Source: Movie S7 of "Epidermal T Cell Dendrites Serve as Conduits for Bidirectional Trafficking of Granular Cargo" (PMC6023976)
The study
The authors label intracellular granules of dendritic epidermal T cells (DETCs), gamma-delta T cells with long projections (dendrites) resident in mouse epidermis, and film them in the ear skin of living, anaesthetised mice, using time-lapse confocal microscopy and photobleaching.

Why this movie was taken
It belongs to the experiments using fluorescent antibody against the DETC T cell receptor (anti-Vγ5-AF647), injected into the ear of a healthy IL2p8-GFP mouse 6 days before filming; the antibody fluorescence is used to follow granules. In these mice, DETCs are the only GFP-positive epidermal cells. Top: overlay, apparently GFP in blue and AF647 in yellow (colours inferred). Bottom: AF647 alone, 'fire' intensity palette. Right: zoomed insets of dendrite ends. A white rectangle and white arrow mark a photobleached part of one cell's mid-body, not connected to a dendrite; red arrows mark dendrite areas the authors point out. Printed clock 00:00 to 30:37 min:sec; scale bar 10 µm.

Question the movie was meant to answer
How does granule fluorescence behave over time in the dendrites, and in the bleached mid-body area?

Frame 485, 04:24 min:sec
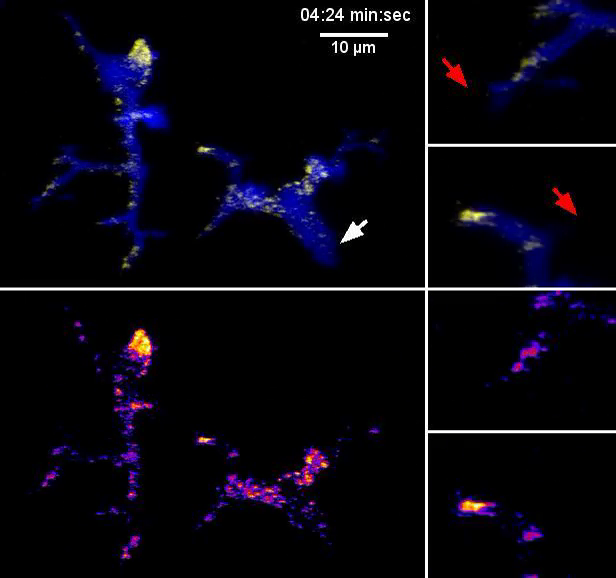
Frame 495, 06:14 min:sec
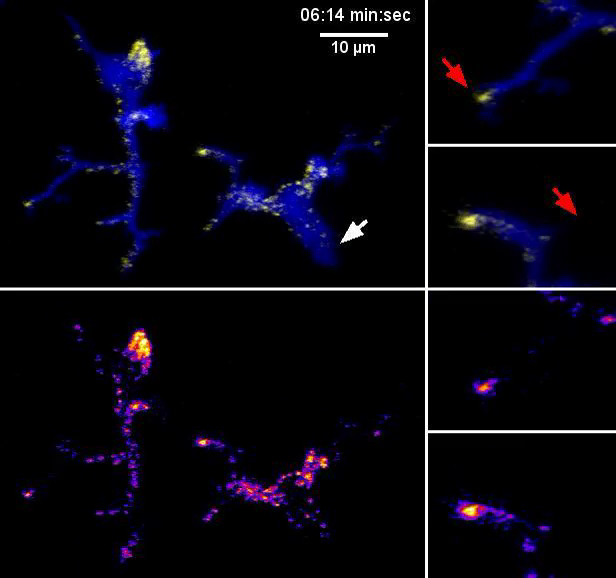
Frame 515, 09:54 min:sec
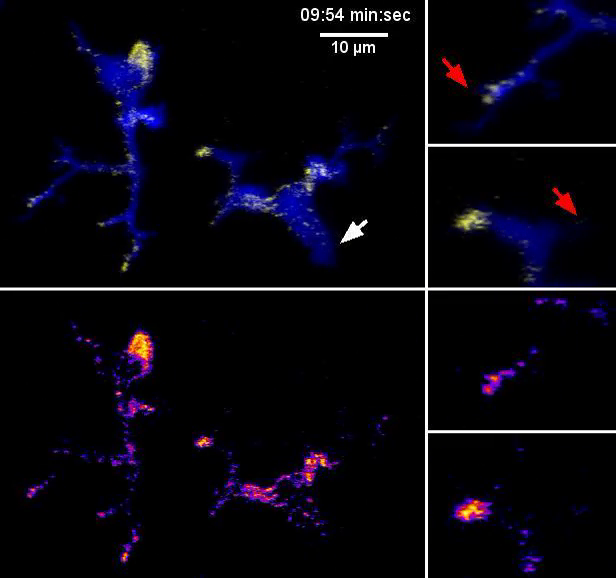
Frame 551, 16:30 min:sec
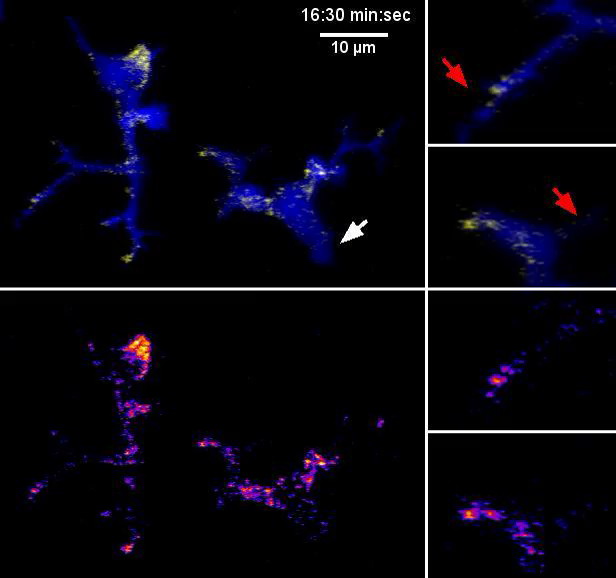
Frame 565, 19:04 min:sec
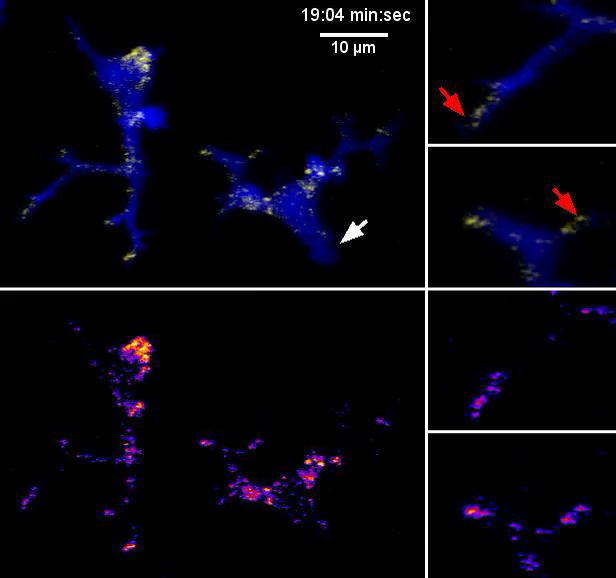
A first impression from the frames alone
Dendrites grow first and are stocked with TCR label minutes later. Seen: dendrite 1's GFP grows past its label knot by about 7:20, while most label enters that extension only at 17:36 to 19:04. Dendrite 2's side branch holds GFP by about 9:54, but its first AF647 comes at 13:56 to 14:40 and lasting label only from about 17:00. Two processes in two cells show the same order. Inference: extension does not need labelled granules at the tip, and a new branch may become competent for delivery only after maturing, for example when microtubules enter it. The lag could also simply be the time the branch takes to thicken enough to hold granules. The background does not predict this order.

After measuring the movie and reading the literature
Two skin T-cell arms grew before granules followed
In the two skin T-cell arms examined, the arm lengthened first and labelled granules moved into the new part roughly two to ten minutes later, an order the authors already describe in words, and other growing spots in the same movie did not all follow it.

Dendritic epidermal T cells keep lysosome-like granules, marked here by internalised anti-TCR antibody, at the ends of their arms. Does a growing arm carry its granules along, or do they follow?

In the two processes the first reader named, they follow: 2 of 2 processes, 3 of 3 extension steps, two cells, one movie. It is not a rule. A search for all newly GFP-filled areas found, outside that pair, two with GFP first, two with label first and three essentially unlabelled. In Movie S1, granules enter the one scorable new dendrite while it still lengthens. None of five other movies repeats a long empty interval.

Dendrite 1 runs from 5.5 to about 11 µm in under eight minutes. Its label knot follows in two hops, near 5 min and at 17-19 min. The first lag is about 1-3 min; the second is 10 min at low GFP thresholds but 5 min at a stricter one. Summed label is about constant across hops, so an existing knot moved; supply from the body is not needed. In dendrite 2's branch, puncta visit near 14 min, flow is sustained from about 17 min and a tip cluster forms at 18:42. Measured from the branch's own tip, the lag is only about 3 min. Bleaching works against late arrivals.

Is emptiness special to new growth? Windows on dendrite 1's mature shaft were empty in 43-72% of frames, for at most 5.5 min at a stretch (8.1 at a looser threshold). Dendrite 2's branch is similar. Dendrite 1's distal stretch was empty in every frame for about 10 min, longer than any mature window. It also has much less GFP, so fewer granules are expected, and no match for GFP was made. GFP there rises as the label enters, suggesting thickening, but not so in dendrite 2. One spur with good GFP was never stocked.

What is seen is an order in two processes. The cause (few granules, thickness, or microtubule-dependent licensing) is untested: there is no cytoskeletal marker, no raw stack, and processed projections limit claims of absence.

The paper already states the sequence: lysosomes enter soon after budding and accumulate once length has stabilised (Figure 3). It proposes motors and microtubules, and calls S7's filling quick, without a lag. Figures 1, 3, 4, 5, S2 and S4 plot none. Nearest elsewhere, axon branches form before microtubules and ER enter. What is left is small: lag values and stop-and-go hops.

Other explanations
(1) Maturing competence, for example microtubule entry: fits 1 of 2 processes (dendrite 1's unusually long empty run) and the 1 spur never stocked; against: S1 early entry, brief early puncta in dendrite 2, 2 label-first regions; no marker. About 15%. (2) Thickness limit: in dendrite 1 GFP at 8.6-9.6 µm rises from about 20 to 43 around 15-17.5 min as label enters (for); in dendrite 2 GFP at 2-3 µm is flat from about 10 min through entry, and the spur stayed empty at GFP about 30 (against). A contributor in dendrite 1; included in the main reading. (3) Pure chance with few granules: adequate for dendrite 2, weaker for dendrite 1. Included in part. (4) Detection: thresholding and contrast stretching can erase dim puncta, and left-cell label falls 355 to 201; against: bright clusters arrive later, opposite to bleaching. About 10%. (5) Depth: methods use z-stacks and maximum projections, but the S7 range is not stated and a tip leaving the stack cannot be excluded. About 5%. (6) Noise or motion of old tips: relevant to the automatic regions, not to the two named kymographs. About 5%.

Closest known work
PMC6023976 (source, opened) is nearest: same cells, label and movie, and the order growth, entry, accumulation; left over are only the lag values and hops in 2 processes. PMC8916118 (opened at matching passages): premature neuronal axon branches are actin protrusions without microtubules, and microtubules with ER move into preformed branches; same growth-before-organelles logic, different cell, cargo and fixed samples. PMC5411814 (opened at matching passages): KIF1A and syt-IV cargo enter spines with transient microtubule entry; possible mechanism, different system. PMC13734103 and PMC3483219 (abstract openings only): lysosomes in axons, and at protrusion tips. PMC8901436 (opened, keyword search, no match): DETC TCR aggregates, different question. No DETC paper with a measured lag in 6 searches.

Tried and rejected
First kymograph thresholds were corrupted by inset borders and the red arrow and the unmasked dendrite-1 total by the arrow; replaced by masked measurements. A claim that the mature shaft is as empty as the new extension was tested and failed for dendrite 1. A general 'GFP leads label' rule failed in the automatic search (2 label first outside the named pair). S1 lag could not be timed: gated noisy LysoTracker and annotation stills. Supply of dendrite 2's branch from the old arm tip: that tip falls while the branch gains, but it also retracts and label bleaches, so unproven.

